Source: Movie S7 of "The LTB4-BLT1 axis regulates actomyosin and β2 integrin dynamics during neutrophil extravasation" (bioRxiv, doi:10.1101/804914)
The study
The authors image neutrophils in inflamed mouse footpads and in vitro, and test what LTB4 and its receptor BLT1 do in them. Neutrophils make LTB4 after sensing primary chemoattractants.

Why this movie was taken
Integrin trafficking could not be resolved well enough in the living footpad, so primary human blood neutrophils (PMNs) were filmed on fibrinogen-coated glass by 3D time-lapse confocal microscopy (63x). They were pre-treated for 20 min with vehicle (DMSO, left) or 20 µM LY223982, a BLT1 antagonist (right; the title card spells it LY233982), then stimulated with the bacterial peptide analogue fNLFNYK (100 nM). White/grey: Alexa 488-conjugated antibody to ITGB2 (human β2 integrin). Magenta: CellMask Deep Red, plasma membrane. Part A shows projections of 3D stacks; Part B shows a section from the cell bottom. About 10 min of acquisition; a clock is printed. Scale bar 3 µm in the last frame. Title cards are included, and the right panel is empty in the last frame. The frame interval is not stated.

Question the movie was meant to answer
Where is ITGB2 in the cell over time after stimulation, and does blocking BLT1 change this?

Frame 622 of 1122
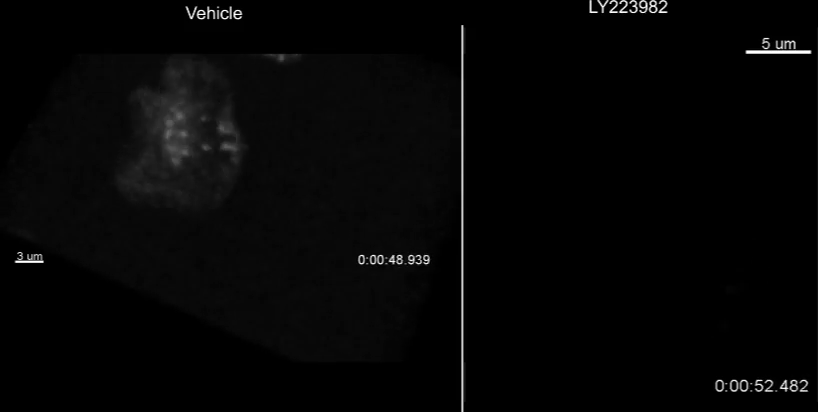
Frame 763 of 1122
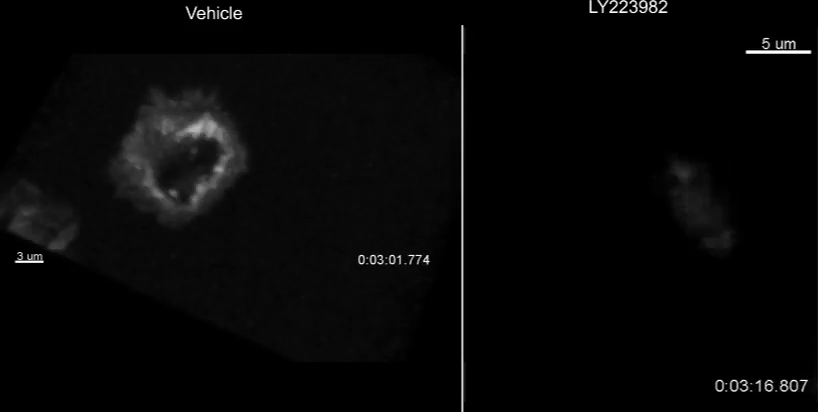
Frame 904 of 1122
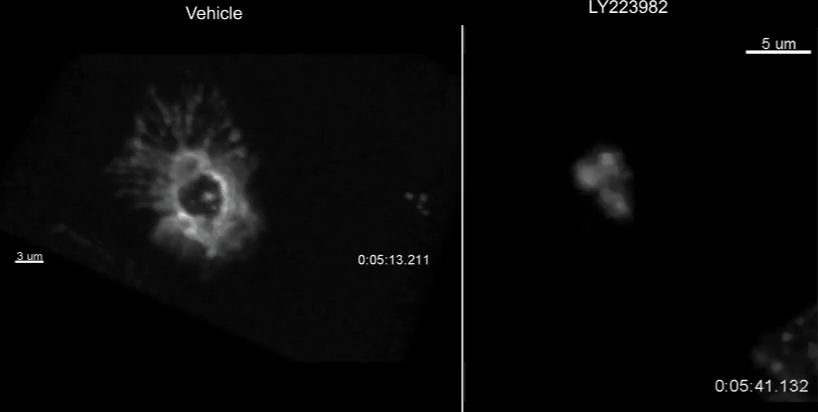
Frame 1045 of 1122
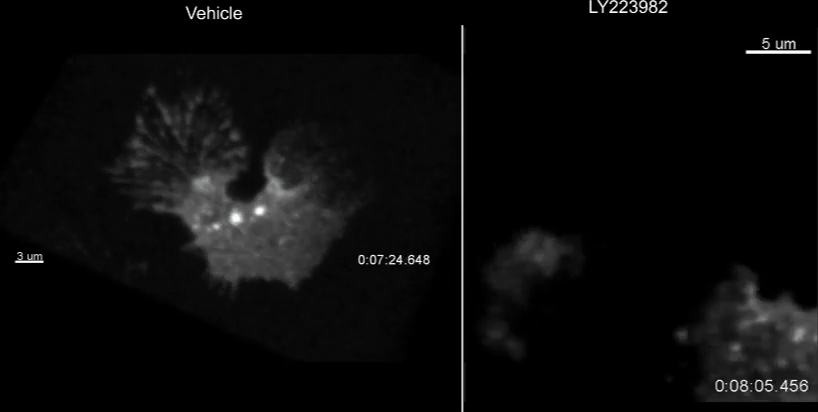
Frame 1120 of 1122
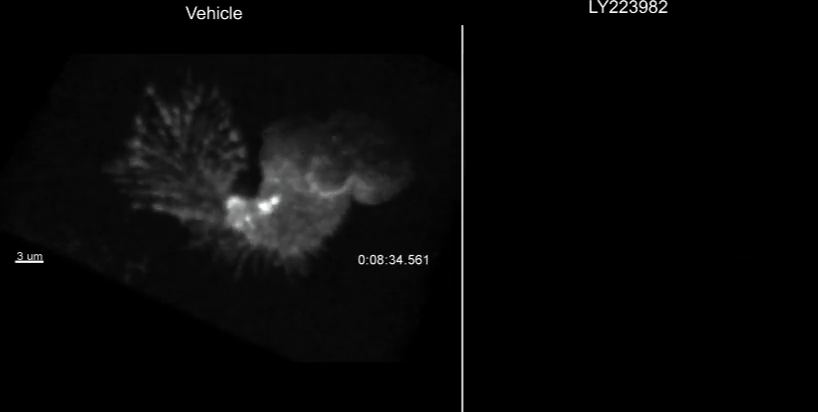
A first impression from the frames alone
ITGB2 spots are already inside the dark centre before the row forms as the dome sinks. Seen: distinct ITGB2 blobs lie inside the ring at 3:07-5:35, including one prominent blob at 5:06-5:13. At 6:06 several bright spots lie in the lower part of the still visible cavity and just beyond it, and by 6:35 they form a line behind the lamella. Bright basal spots are also present while the cell is flat at 0:37-1:37 and become inconspicuous once the ring and dome appear at 2:07. Inference: a pool of spots may travel with the cell body, leaving or entering the basal section as the cell domes and flattens, so the row need not be assembled from new adhesions. The sampled frames do not prove the identity of individual spots.

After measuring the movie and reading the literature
Most row spots trace to the ring edge
In the one neutrophil that shows the whole sequence, there really are integrin spots inside the dark centre of the adhesion ring, but 4 of the 5 later row spots trace back to the ring's edge, one comes from elsewhere, and none traces to the tracked inner spot.

What cannot be tested comes first: the original stacks are not available, so no spot has a measured depth; surface and internal label cannot be separated; and only one vehicle cell shows the whole sequence. Everything below is about that cell.

A stimulated human neutrophil on fibrinogen builds a β2-integrin (ITGB2) ring under its raised body, then throws out a lamella and crawls away, leaving a row of bright spots. The first reader saw spots inside the ring and proposed that this pool comes down with the sinking body to make the row.

The interior spots are real. The most prominent tracks from frame 869 to 985 with contrast 17-50 against a cell-free maximum of 4.5. Early basal spots are also real, and weaker ones remain inside when the ring forms.

The link to the row is not supported. Of five mature row spots, four back-track to 0.2-0.5 µm from the old ring wall, one arises elsewhere, and none leads to the tracked interior blob. At first appearance 6 of 6 spots lie within 0.8 µm of the old wall (p = 0.003 against random pixels), but from frame 961 this is no better than chance, because other spots appear in the lamella. In the 3D projection, beads increase at the base at 5:57-6:06 while the column is tall; it collapses at 6:19-6:28, also when measured over the whole left panel.

Several measurements weaken this. Front-arc variation had begun to rise before beads were visible, a few basal maxima already existed, and one column-height measure is not monotonic. The interior blob approaches the row before it is lost, so one late merger is possible. Three of the four ring-edge spots later drift 0.8-1.1 µm, so they are slow rather than fixed.

The best account is that most of this row arises at the ring's edge. Cause and nature are untested. The paper says that the ring disassembles and that ITGB2 vesicles internalize from the back, labels this row as vesicles (Fig. 4E), and tracks such spots on what looks like the same cell (Fig. S2G). Its quenching data put clusters of polarized vehicle cells largely on the plasma membrane near the adhesion site, so the vesicle label is unproven for this row, not disproved. Fig. S2L already draws endosomes inside the cell at the ring stage.

The ring-to-spots transition and an internal pool are therefore already in the paper. What is added is the origin of four of five spots and their order in one cell. Movie S6 and Fig. 3 cannot test it. Interest is low.

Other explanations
A. Interior pool carried down by the sinking dome, about 0.15 for most of the row. For: interior blobs pre-exist; the tracked one approaches the row before it is lost. Against: 0 of 5 row spots back-track to it, beads precede collapse, and it is still visible beside them. Other, fainter interior blobs were not each tracked.
B. Endocytic vesicles forming at the ring as it disassembles (authors' reading); compatible with ring-edge origin; about 0.5 as the nature of the spots. For: paper's labels and dynamin-dependent uptake in population assays; the spots drift rather than stay fixed. Against: no live quenching of this cell; the paper's own quenching puts ITGB2 clusters of polarized vehicle cells largely at the plasma membrane around the adhesion site.
C. Surface adhesion or membrane clusters left from the ring, about 0.35. For: rim position, little early movement. Against: later drift, no adhesion marker, and CellMask colour separation is undecidable here.
D. Focus or section effect: about 0.1 for the row, since the 3D projection also shows beads; plausible for the dimming of early spots at about 1:50-2:07.
E. Noise, saturation or duplicate frames: rejected for blobs and row formation.

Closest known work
Nearest: the source preprint 10.1101/804914 (opened): same cell, ring disassembly then rear ITGB2 vesicles. Left as new: only the origin of 4 of 5 row spots at the ring edge, and beading before column collapse, in one cell. PMC3372505 (opened, passages): LFA-1 with EEA1/Gαq vesicles near nucleus and rear of migrating T cells; same idea of a rear recycling pool, different cell, no ring. PMC2994845 (opened, passages): LFA-1 clusters need calpain to turn over at the T-cell rear; same idea of retained integrin clusters, different cell, no ring beading. PMC10431918 (opened, passages): neutrophil uropod detachment and closed β2 integrin; no spot tracking. PMC5674152 and PMC10397319 (not opened, listings only): integrins and migrasomes. Shaw 2004, cited by the authors for the ring, was not read.

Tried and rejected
Automatic circular ring fit failed, replaced by a watershed cavity. Cell-free peak count in a check discarded because its field may overlap the clock text. CellMask at row spots undecidable. Wall distance as a stand-alone test: fails against chance from frame 961. My earlier wording that the spots stay nearly fixed was too strong and is withdrawn. The neighbouring LY223982 cell has basal spots but its earlier history is off-field. Movie S6 too coarse. Searches gave no direct match among listed titles.

